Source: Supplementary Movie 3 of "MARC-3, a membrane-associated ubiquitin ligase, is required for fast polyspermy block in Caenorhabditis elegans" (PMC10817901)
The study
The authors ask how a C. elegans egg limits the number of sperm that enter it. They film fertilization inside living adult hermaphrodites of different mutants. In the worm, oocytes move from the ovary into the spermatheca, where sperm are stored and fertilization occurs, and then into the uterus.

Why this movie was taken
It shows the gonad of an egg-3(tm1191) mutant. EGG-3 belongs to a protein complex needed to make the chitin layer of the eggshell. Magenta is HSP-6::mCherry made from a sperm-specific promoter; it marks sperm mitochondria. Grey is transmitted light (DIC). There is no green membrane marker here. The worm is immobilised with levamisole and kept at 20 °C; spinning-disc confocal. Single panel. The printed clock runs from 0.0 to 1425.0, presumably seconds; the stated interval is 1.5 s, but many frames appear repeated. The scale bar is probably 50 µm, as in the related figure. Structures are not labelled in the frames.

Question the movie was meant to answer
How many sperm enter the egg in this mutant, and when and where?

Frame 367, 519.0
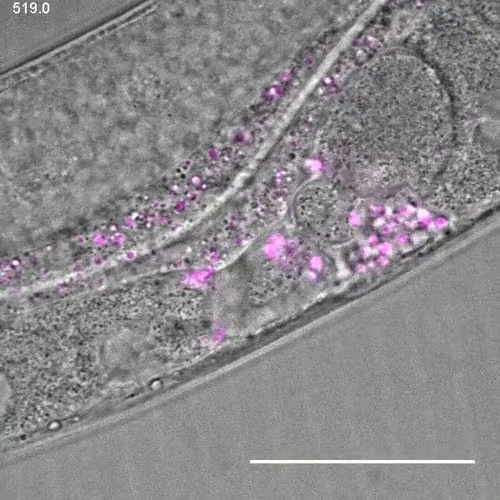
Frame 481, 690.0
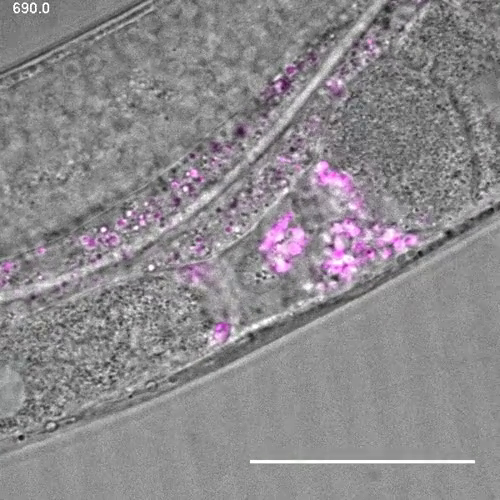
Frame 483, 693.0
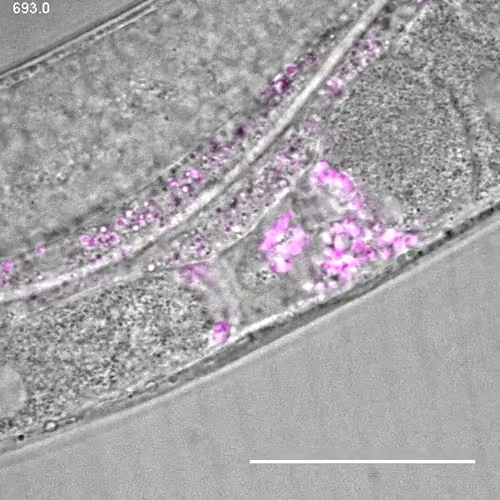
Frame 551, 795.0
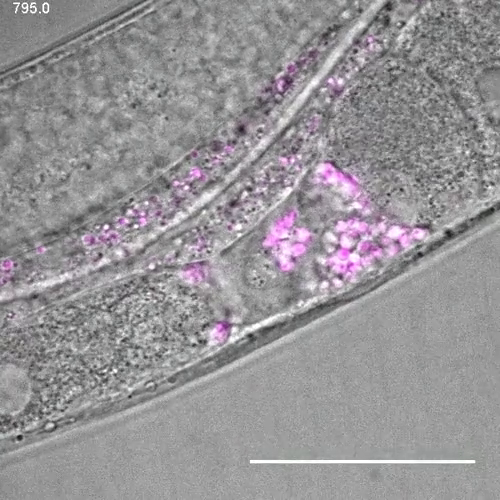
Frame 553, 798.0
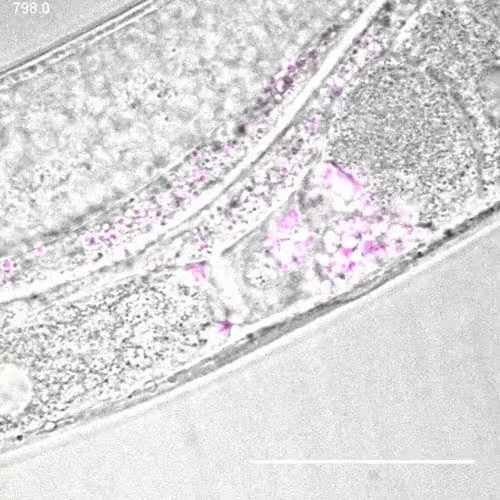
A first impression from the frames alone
The egg leaves a rounded, granule-filled fragment behind in the spermatheca. Seen: no such body is in the empty spermatheca at 0.0-210 s. At 516-519 s a yolky lobe is still held in the valve. Faint granules then remain in the lumen (558-684 s) and sharpen into a bounded, rounded body several micrometres across that lasts to 1425 s. Its granules resemble the egg's yolk granules. Inference: the valve or spermatheca cut off a piece of egg during exit, perhaps because this egg lacks normal surface reinforcement. If so, EGG-3 or the eggshell complex would protect the egg mechanically as well as limit sperm entry. The link to the egg is blurred by focus, and there is no wild-type comparison here.

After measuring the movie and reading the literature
A scrap of egg stays in the spermatheca
In the one exit filmed, an eggshell-defective worm egg seems to lose its tail as it squeezes out of the sperm-storage chamber, leaving a rounded granular scrap about 10 µm across; egg scraps like this are already known, including in normal worms.

What is missing comes first. This is one exit of one egg-3 egg, in one optical plane, without a membrane or yolk label. Separation of the piece, its yolk content and any role of EGG-3 cannot be tested here.

What is seen is clear enough. Before ovulation the lumen beside the stored sperm is smooth: granular texture covers 8-247 px across 71 frames. At exit the egg's tail narrows inside the lumen. Between frames 361 and 367 a wall line closes between the tail and a lobe held in the exit valve, and sperm fill the gap. Granules remain where the tail was. Their signal dips at frames 377-409, then recovers into a bounded body roughly 10 µm across that lasts to the end.

The dip is the weak point. All 17 dip frames exceed the pre-ovulation maximum at the stricter threshold, but the looser threshold and the spot counts overlap it. A correlation test could not discriminate. Stored sperm are slightly sharper after exit, which allows some local focus change.

The best reading is that the valve cut off the rear of this egg (about 70%). An older fragment coming into view is the main rival (about 16%). Movie 1 makes it real: a germline-marked body of 8-9 µm slides along an incoming oocyte there. Absence of a granular body at 0-210 s argues against it in this movie.

That EGG-3 protects the egg mechanically does not follow. The paper counts fragments in wild type (median about 1 per gonad arm, 12 of 16 arms with at least one, read from the plot) and more in marc-3. A reviewer says fragments arise when the spermatheca closes on the oocyte, in many backgrounds, and warns against inferring fragility. The only other exit filmed, marc-3, leaves a small sliver; one against one gives no rate.

The paper's Fig. 6B uses this movie, marks only sperm, and shows the body faintly and unremarked in its last egg-3 panel. The nearest printed result is in the eggshell review: CBD-1-depleted oocytes are often pinched in two as they enter the uterus. The pezo-1 paper shows crushing at the exit valve for a reason other than the shell, and notes that unshelled spe-mutant oocytes survive transit. Left as new is a single filmed example in egg-3, not found described in what I read.

So the observation holds, its origin from this egg is probable, and the cause is untested. Scoring fragments at entry and at exit separately, in egg-3 and wild type, with a membrane marker in z-stacks, would decide it.

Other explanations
(1) An older fragment, out of plane before, comes into focus (about 16%). For: such a body exists in Movie 1 and moves around the oocyte; slow sharpening; stored sperm slightly sharper after exit. Against: none seen in the empty lumen at 0-210 s; granules stay where the tail was; 17 of 17 dip frames exceed the 71 pre-ovulation frames in texture area. (2) Spermathecal cell, residual body or sperm debris (about 8%). For: no membrane label. Against: no magenta inside, oocyte-like granules, onset at exit. (3) Lobe of the next oocyte from the ovary side (about 5%). For: Movie 2 shows such a bleb. Against: no link to the ovary side in this plane. (4) Focus or display artefact with no body (about 1%). Against: it persists for hundreds of frames.

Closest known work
Nearest: PMC5603424 (eggshell review, passages opened): CBD-1-depleted ovulated oocytes are 'often pinched in two as they enter the uterus, indicative of possible eggshell defects', citing Johnston et al. 2010; CBD-1 is needed to place EGG-1/2 and hence EGG-3. Same kind of event and pathway, different gene. Left as new: one filmed example in egg-3 of a small piece apparently retained in the spermatheca at exit. PMC10817901 (source, passages opened): fragments counted in wild type and marc-3, not egg-3, exit not singled out. PMC7340503 (pezo-1, passages opened): oocytes crushed at an incompletely open exit valve, others pinched by the distal valve, oocyte debris in the spermatheca; notes that unshelled spe-mutant oocytes survive transit. PMC13042291 (egg-1 egg-2 deletions, passages opened): continuous but permeable eggshell, unlike the RNAi study. PMC1635065 (gna-2/chs-1, passages opened): chitin-less embryos fragile and sometimes break. Johnston et al. 2010 itself not opened.

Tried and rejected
First contrast measure in a rectangle often locked onto the window edge; replaced by a lumen polygon with sperm masked. Frame-to-frame correlation of the granules could not discriminate: the lumen controls and the empty background correlated as highly or higher. Median spot position is constrained by the fixed window, so it is not evidence of tracking. Movie 1 body size is approximate because the threshold merges it with neighbours. My earlier pre-ovulation texture range (48-114 px) came from five sampled frames; the full range is 8-247 px.

